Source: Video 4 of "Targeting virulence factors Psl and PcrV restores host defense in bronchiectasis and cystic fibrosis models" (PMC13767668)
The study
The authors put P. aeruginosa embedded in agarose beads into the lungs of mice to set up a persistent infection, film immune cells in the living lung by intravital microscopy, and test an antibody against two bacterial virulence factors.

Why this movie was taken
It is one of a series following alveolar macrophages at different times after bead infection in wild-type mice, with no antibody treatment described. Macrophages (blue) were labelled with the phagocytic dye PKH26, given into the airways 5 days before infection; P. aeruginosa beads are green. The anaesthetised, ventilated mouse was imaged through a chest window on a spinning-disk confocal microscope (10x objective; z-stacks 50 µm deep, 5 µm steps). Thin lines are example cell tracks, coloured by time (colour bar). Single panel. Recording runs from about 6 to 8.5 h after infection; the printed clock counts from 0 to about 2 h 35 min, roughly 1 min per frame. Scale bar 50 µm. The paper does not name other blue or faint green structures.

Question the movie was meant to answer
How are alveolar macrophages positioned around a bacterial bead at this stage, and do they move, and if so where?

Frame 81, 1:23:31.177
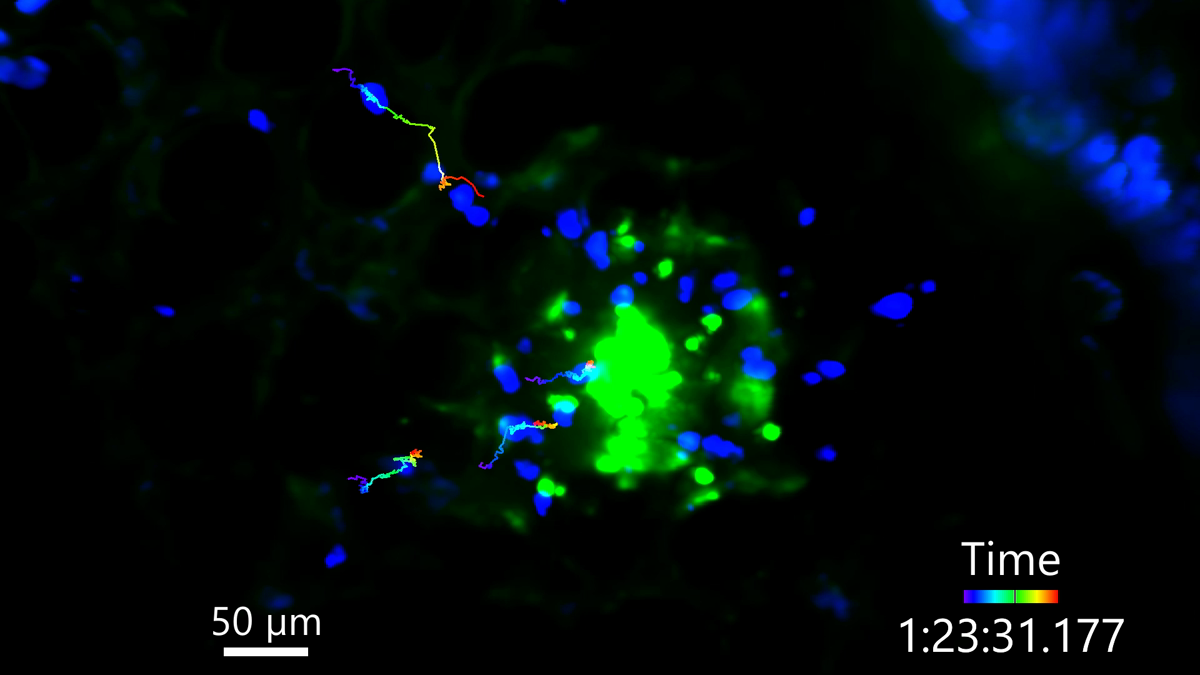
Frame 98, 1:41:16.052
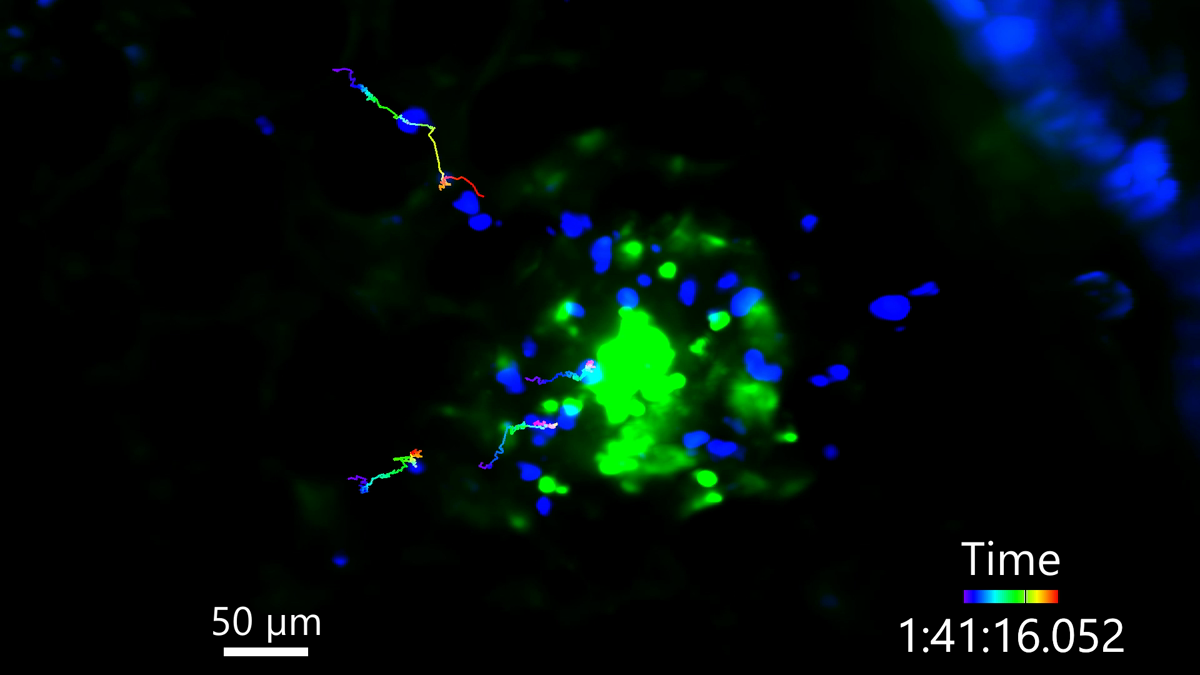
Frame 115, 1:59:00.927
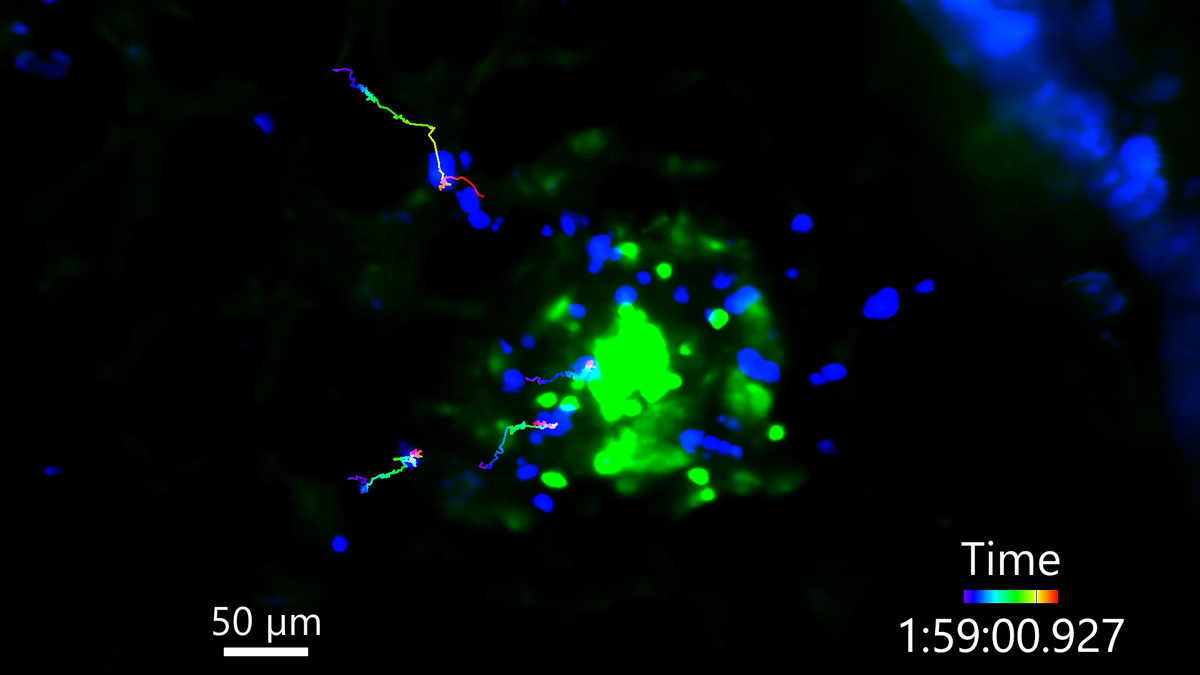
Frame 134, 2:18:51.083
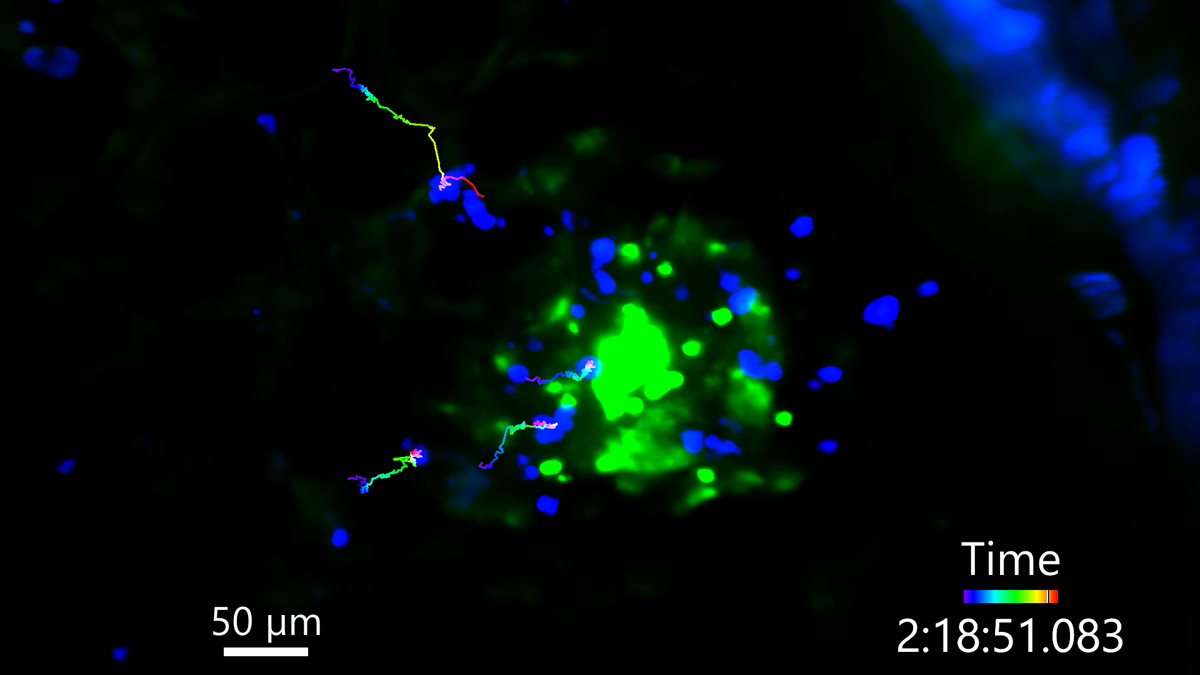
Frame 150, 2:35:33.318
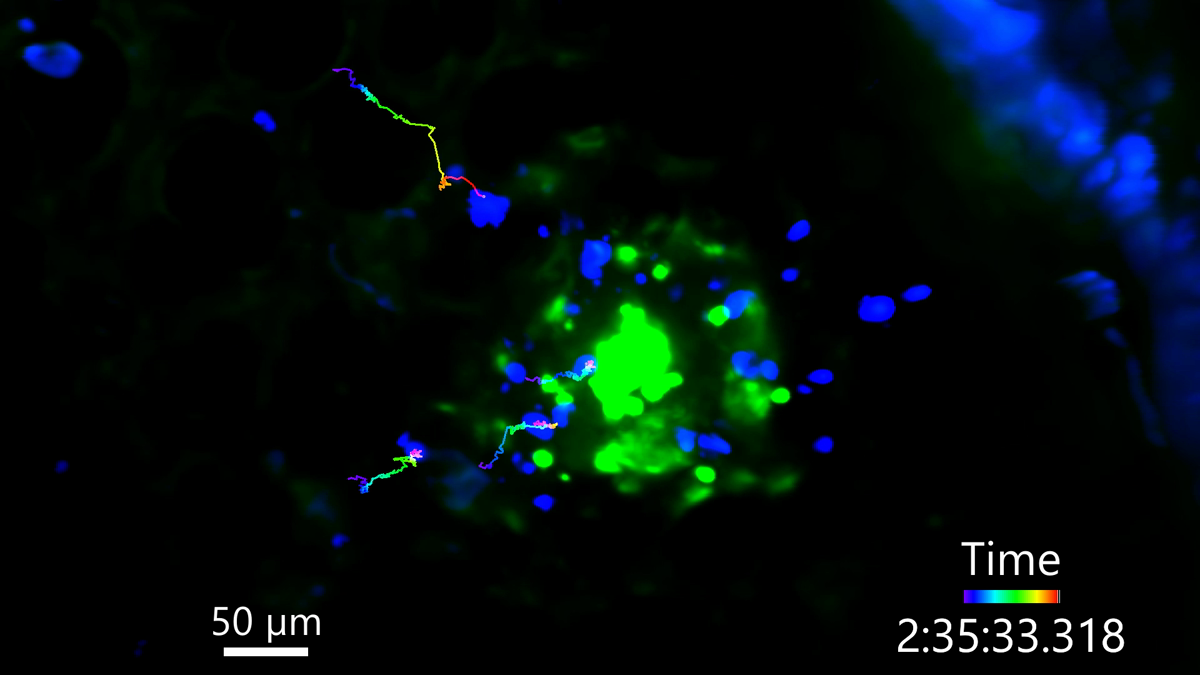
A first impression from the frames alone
A compact, cell-sized bacterial clump travels along the bead edge. Seen: a rounded clump stays at nearly the same place from about 0:43 to 1:59, then moves gradually upward along the bead edge by very roughly 20 µm, while the macrophages just outside shift much less. It seems to be the clump that vanished and returned near 0:37–0:42. A late start and steady progress without matching movement of neighbours are unlike whole-field drift. Inference: an unlabelled phagocyte, for example a neutrophil, could be carrying it; a loosened piece of agarose sliding or a microcolony reshaping are alternatives. This is distinct from the earlier inward-moving clump in note 8.

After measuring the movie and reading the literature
A bacterial clump moves along the bead's edge
In one mouse lung about eight hours after infection, one of 33 tracked green bacterial clumps moved about 20 micrometres along the edge of a bacterial bead while its neighbours moved much less and in other directions; what moved it cannot be seen.

What cannot be tested comes first. This movie has no neutrophil label, no label on the agarose and no depth information, so the cause of the movement is open. The movement itself can be measured.

The bead is surrounded by blue macrophages and compact green bodies about the size of cells. One of them, on the right lower margin, is a single object with no exchange for a neighbour in frames 43-150. Between frames 115 and 147 it climbs 20.2 µm along the bead edge after correction for shared motion. It is the furthest mover of 33 green objects (median 2.2, next 11.7 µm). Thirty blue objects have a median of 2.0 µm, and the known migrating macrophage, our positive control, is found at 17.9 µm. Height falls almost monotonically (Spearman -0.97), with a pause in the middle.

Two parts of the first account are wrong. The clump was not parked from 0:43 to 1:59: it moved outward by some 13 µm, so the event near 2 h is a turn. And neighbours were not all still: three nearby macrophages moved 6-7.5 µm, though leftward rather than upward. The apparent disappearance is one dim, broken frame, 37.

The clump is saturated green with almost no blue, so it is not a brightly PKH26-labelled macrophage. The paper reports neutrophils tightly around beads by 4 h and still arriving at 6 h, and they are unlabelled here. A neutrophil holding a packet of bacteria is my leading inference, at about 45%. Three measurements speak against it: the slow 0.6 µm/min; the 9-12 µm size, when only aggregates of about 5 µm or less were consistently engulfed in vitro; and the other 32 green objects, none of which travels more than 11.7 µm. A loosened microcolony pushed by invisible cells is nearly as likely, at about 38%.

There is no secure repeat in five movies opened. In Video 9 one green blob ends about 10 µm further out, but it is intermittently lost and red is saturated around it. Nothing comparable appears in Video 5 (maximum 6.9 µm) or Video 3 (12.9 µm in one early window, otherwise 8.3 or less). Videos 10 and 1 were only looked at.

The text and legends I read do not mention the event; Figure 4 was not available. Phagocytes taking pieces of aggregates and moving off is known in vitro. What is left as new is one in vivo example of a moving clump, of modest interest. Unsaturated Ly6G label with fluorescent agarose would decide.

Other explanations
1. Passive displacement (about 38%): a loosened microcolony or bead fragment pushed by unlabelled cells or sliding on the agarose surface. For: slow, hugs the bead edge, stays saturated. Against: pauses and a turn, and no tracked neighbour moves with it, although unlabelled pushing cells would be invisible and an uneven push would also give pauses. Not excluded.
2. Unlabelled or weakly labelled macrophage (about 12%): speed matches the migrating macrophage (17.9 µm in the same window). Against: no blue in the clump, while other overlaps show cyan; the paper reports monocyte-derived macrophages rising from 24 h.
3. Growth or reshaping of a microcolony (about 3%): the trailing edge leaves its old place and area fluctuates without steady growth.
4. Drift, focus, or one clump fading as another enters (about 2%): common drift under 1 µm and frame-by-frame continuity. Movement in depth cannot be measured; size flicker and frame 37 are probably focus or breathing.

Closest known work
Nearest opened: PMC7568703 (opened by keyword). In vitro live imaging of human neutrophils with P. aeruginosa and other aggregates: about 5 µm or smaller consistently taken up; with S. epidermidis, several neutrophils engulfed larger pieces and moved on; with a P. aeruginosa rhlA mutant, some moved out of view after phagocytosis. Same: phagocytes taking pieces of aggregate away. Differs: in vitro, no bead, no lung.
PMC13767668 (source, opened): neutrophils swarm beads at 3-6 h; no moving clump described.
PMC8435793 (opened by keyword): intravital imaging of slowed phagocytes at S. aureus biofilm inocula in mouse ear. Differs: organism, organ, no bacterial packet tracked in the passages read.
PMC13419584 (not opened, abstract only): motile neutrophil-derived cytoplasts associating with P. aeruginosa in the lung. Differs: capillary setting.
Left as new: only a single in vivo example of a cell-sized bacterial clump moving at a bead edge in the lung at 6-8.5 h; carriage is not shown.

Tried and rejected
Whole-image phase correlation gave inconsistent green and blue shifts, probably because of the static track overlay and saturated core, so the median of long tracks was used. Global drift, repeated frames (all successive frames differ) and hand-over between two clumps were rejected. Video 9's red channel could not identify the carrier; a first attempt at that measurement crashed. Motion before about frame 10 was not used (about 8 µm early settling). The claims that the clump was parked until 1:59 and that all neighbours were still were dropped.

